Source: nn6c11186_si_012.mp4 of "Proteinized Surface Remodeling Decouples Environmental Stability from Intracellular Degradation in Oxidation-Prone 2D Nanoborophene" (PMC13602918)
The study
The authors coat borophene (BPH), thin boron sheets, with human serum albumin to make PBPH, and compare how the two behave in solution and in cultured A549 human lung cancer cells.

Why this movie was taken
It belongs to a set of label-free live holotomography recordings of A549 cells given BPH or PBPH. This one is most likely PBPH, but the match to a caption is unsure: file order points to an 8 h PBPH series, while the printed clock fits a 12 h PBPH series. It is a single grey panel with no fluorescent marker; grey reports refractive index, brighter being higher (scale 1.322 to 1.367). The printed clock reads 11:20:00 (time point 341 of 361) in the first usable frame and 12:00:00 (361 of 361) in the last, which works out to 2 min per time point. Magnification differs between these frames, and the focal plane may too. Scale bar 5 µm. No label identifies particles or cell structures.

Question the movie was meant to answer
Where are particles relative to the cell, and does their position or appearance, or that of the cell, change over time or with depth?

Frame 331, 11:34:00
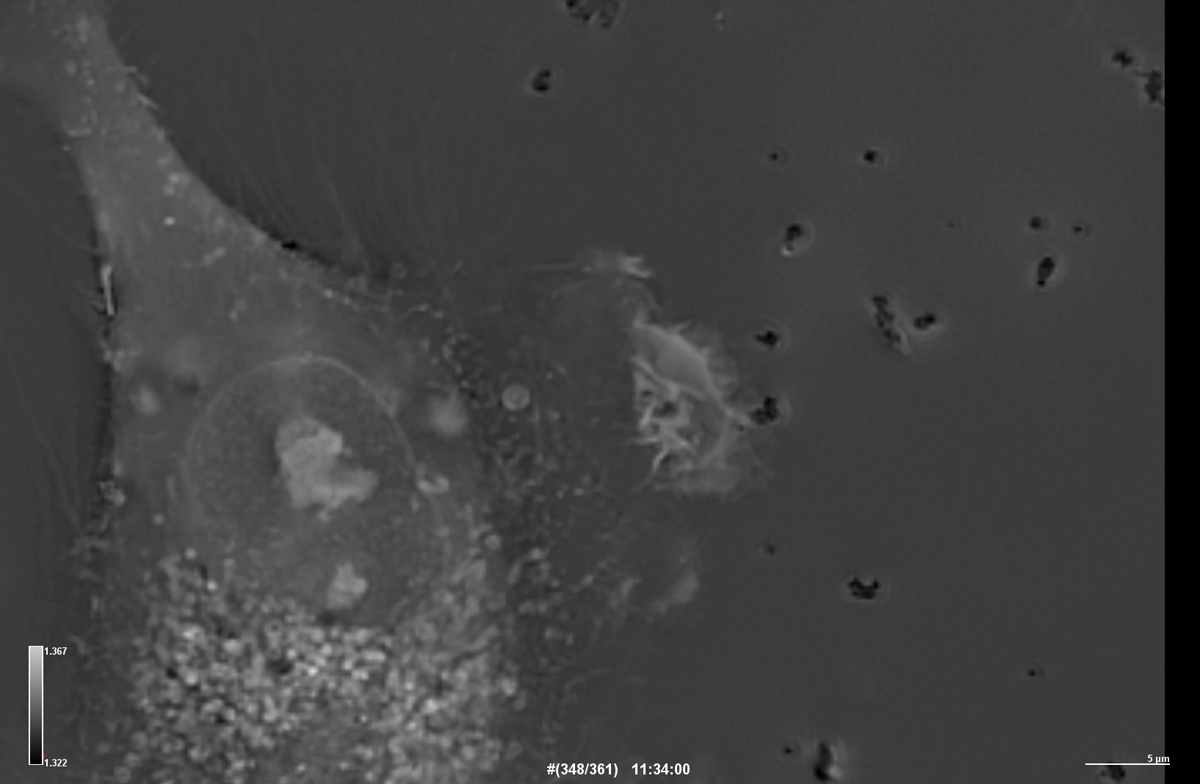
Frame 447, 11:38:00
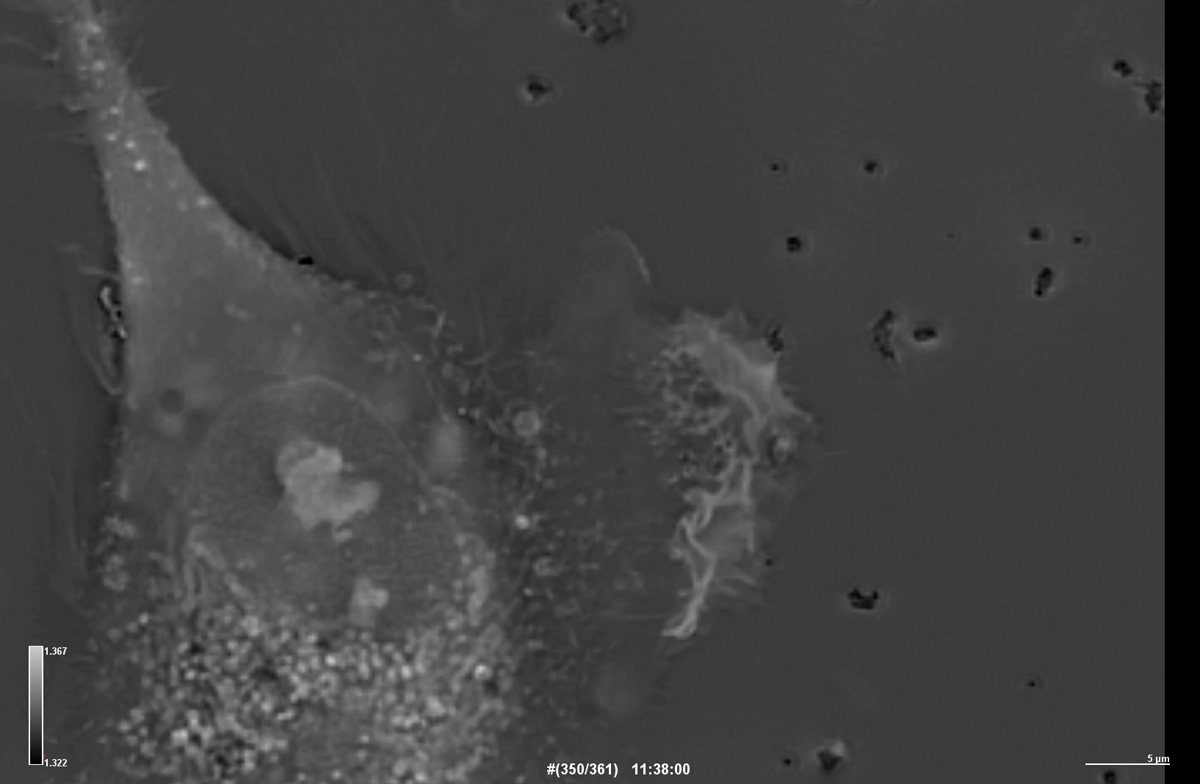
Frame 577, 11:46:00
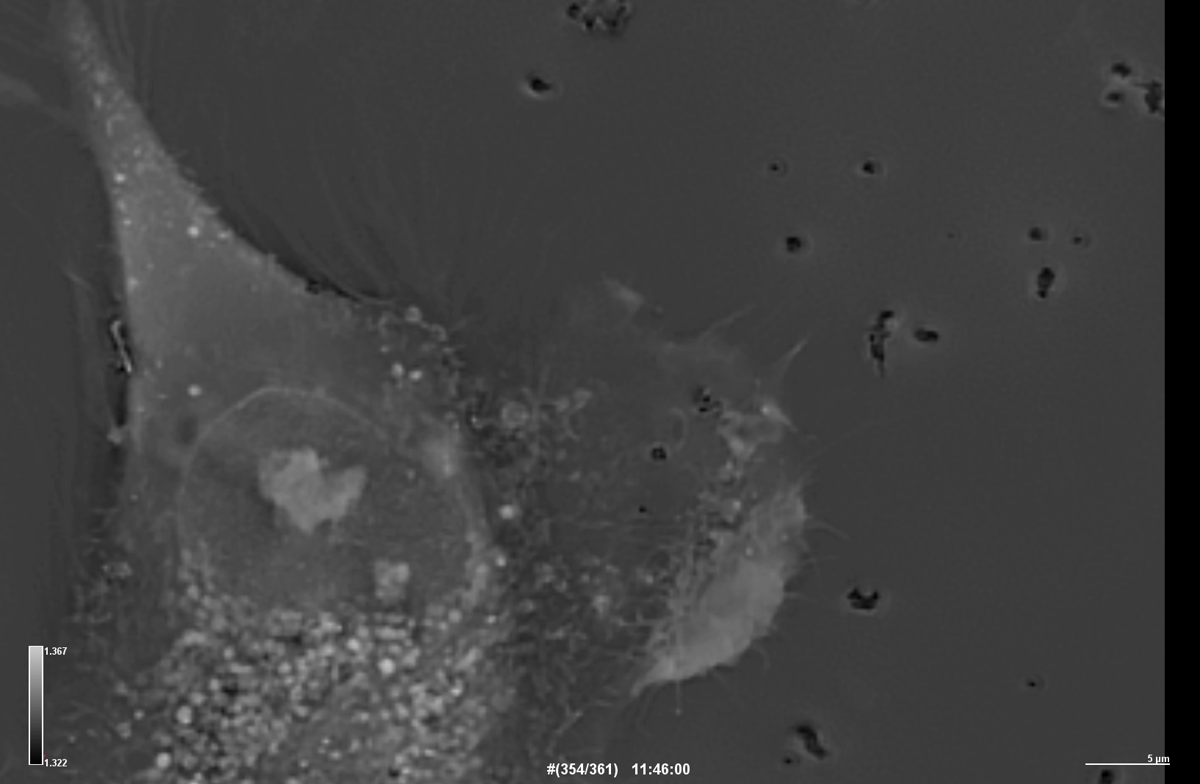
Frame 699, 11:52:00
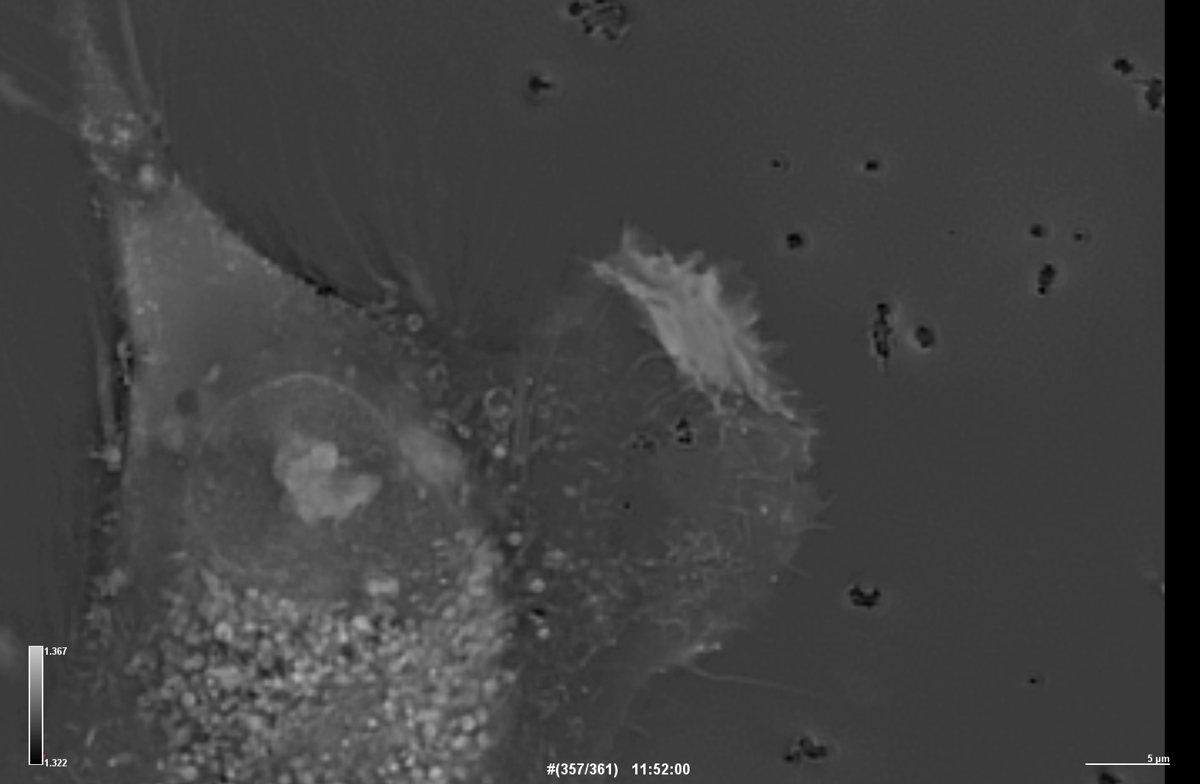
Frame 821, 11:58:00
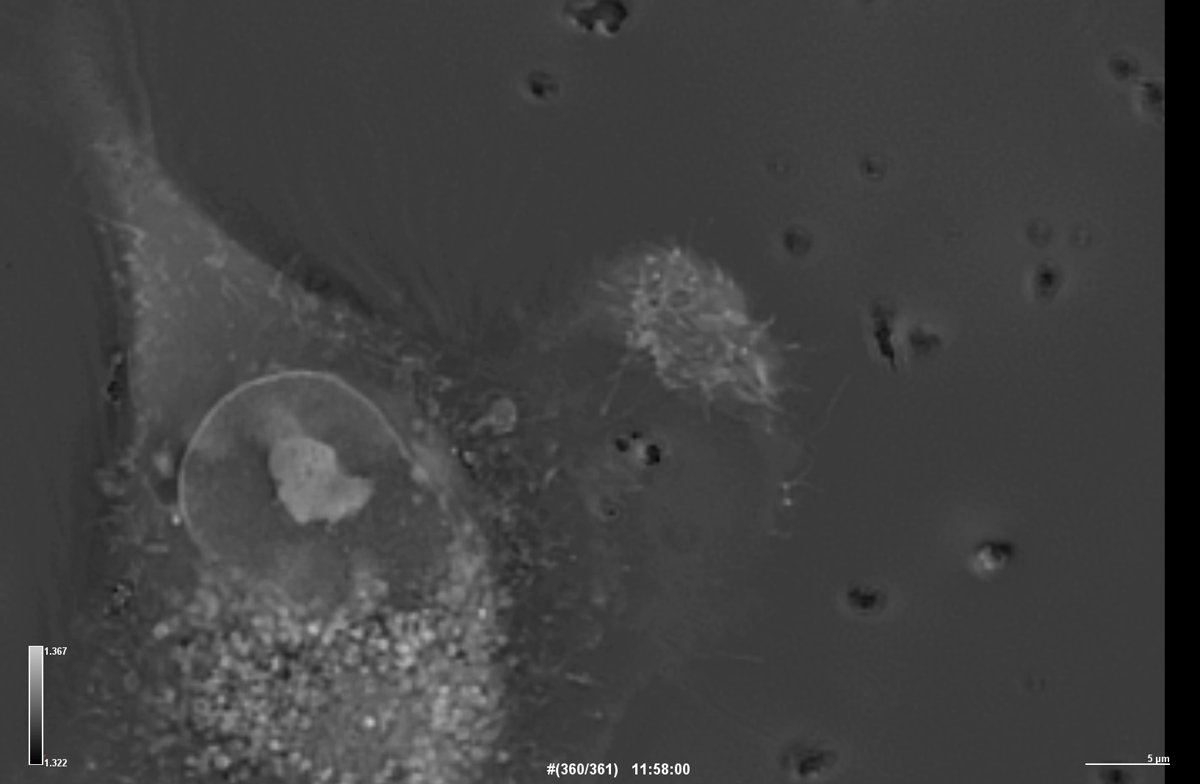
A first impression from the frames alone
A ruffling lamella contacts particle clumps of micrometre size and carries them inward in a fast phase, then a slow one. Seen: the nearest clumps lie outside the margin at 11:26, meet the ruffle at 11:34, and are overlapped or touched by the sheet at 11:38. By 11:46 clumps lie well inside the outline, while distant ones stay put. Earlier measurements give about 5 µm in two minutes for the lower clump, then 0.4 µm/min or less, and near arrest by 12:00. The upper clump slows more gradually. Known: matter attached to lamellipodia can ride retrograde actin flow, which is slower in the lamella behind. Inference: the cell gathers aggregates too large for ordinary coated pits by surface coupling, and they stall in the lamella instead of going straight to perinuclear lysosomes. Weak point: the lower clump's identity between 11:38 and 11:40 rests on one two-minute gap and a change of section.

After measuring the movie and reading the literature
Cell edge sweeps up particle clumps, pulls inward
In one cultured lung cancer cell, a thin ruffling sheet touched four small particle clumps on the dish and three were then found several micrometres further in, moving quickly at first and then slowly, while two distant reference clumps stayed put; what pulled them was not tested.

What is not tested comes first: nothing here identifies the motor. There is no actin or membrane marker, no drug, no full depth stack, and 2 min between images, in one cell.

What is seen: an A549 cell extends a ruffling sheet over settled particle clumps. Of four clumps in its path, three were afterwards found inside the sheet; the fourth was lost from view. Two distant reference clumps stayed within about 0.1 µm.

The upper clump is followed at every time point. It was still for ten minutes, then moved inward at up to 1.1 µm/min, then about 0.4, then about 0.2. The lower site held two clumps; the advancing sheet first pushed one outward against its neighbour. By 11:40 one clump lay 5.2 µm inward. Neither section at 11:38 shows it cleanly, so this took up to four minutes, and the first reader's 'two minutes' is an upper reading. A satellite clump, which the reader missed, sat still until 11:38, was absent at 11:40 and was inside at 11:42 with the same area, 6.4 µm away; it slowed from about 1.1 to 0.15 µm/min. Fast-then-slow therefore holds for 3 of 3 recovered clumps.

Against this reading: about half the clump area at the lower site is not recovered; two clumps speed up briefly at 11:54, where the section changes; and height evidence is mixed. Late on (11:56-12:00) captured clumps stay mostly sharp in high sections where those on the glass blur, so they had risen. At 11:40, in the fast phase, they still dimmed like the clumps on the glass. Transport over the upper surface is thus not shown for the fast phase.

Attachment to rearward-flowing actin is the simplest account. Beads of 1 µm on fibroblast lamellipodia ride it at 2.8 µm/min; papillomavirus on filopodia at 2.2. Enclosure in a macropinosome is compatible: vacuoles and rings lie near, but no clear membrane surrounds a clump.

Repetition is weak: in 1 of 5 other movies (si_004) a stationary clump vanishes when touched while a neighbour stays, but it was not recovered inside. Dependence on the albumin coat is open.

The paper's movie captions name 'scavenging' and 'macropinocytosis'; the passages read give no ruffle pick-up or speeds. Images of Figures 8 and 9 were not available; the supplement has no holotomography. The observation is real, most likely a known mechanism with a new cargo.

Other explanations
1) Enclosure: clumps taken into macropinosomes or phagocytic pockets and moved as vesicles (0.35, compatible with flow). For: a round vacuole about 1.7 µm wide in the ruffle at 11:38, rings beside the clumps at 11:42, upper clump compact with a dark ring at 11:50-11:54. Against: no clear membrane round a clump.
2) Mistaken identity (0.15 for the lower, 0.1 for the satellite, under 0.05 for all three). For: one clump settled from the medium at 11:20-11:22, floating ones appear later, speckled patches of unknown nature near (685,460) and (720,455) at 11:38. Against: losses at the edge coincide with gains inside; satellite keeps its size.
3) Dragged along BENEATH the sheet rather than above it (0.15). For: at 11:40 captured clumps dim in the high section like those on the glass. Against: higher focus at 11:56-12:00. Clumps simply left in place on the glass are excluded by displacement.
4) Drift, focus or splice artefact (under 0.03): references fixed to about 0.1 µm.
5) Microtubule transport in the slow phase (0.1): not excluded.

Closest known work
Nearest, PMC5299216 (opened in excerpt): 1 µm polylysine beads at the lamellipodium edge of Swiss 3T3 cells ride rearward at 46.6 nm/s, the speed of actin, sensitive to actin drugs and little to blebbistatin; its introduction says retrograde flow slows in the lamella. Same: size, direction, speed range, slowing. Left as new: the cell reaches clumps already settled on the dish, the cargo is (probably) PBPH, and the cell is A549.
PMC2518865 (opened in excerpt): HPV-16 carried on filopodia and retraction fibres at 2.2 µm/min by retrograde flow, entry at the cell body. Same: gathering before entry. Different: 55 nm virus, thin protrusions.
PMC10212538 (abstract only): ruffles giving rise to macropinocytic cups that take in particles.
PMC13317361 (abstract only): holotomography of pathogen binding and uptake.

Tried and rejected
Drift as cause: rejected. Clumps left in place on the glass: rejected by displacement. Lift during the fast phase: tested, not found at 11:40. Locating the lower clump at 11:38: failed. Recovering all clump area inside: failed, about half missing at the lower site. Following the swept clump in si_004: failed. BPH against PBPH: not testable, no comparable encounter seen in si_003. Literature on cells clearing particles from a substrate: nothing relevant returned. Could not be run: actin or membrane marker, inhibitors, full z-stack, faster sampling.

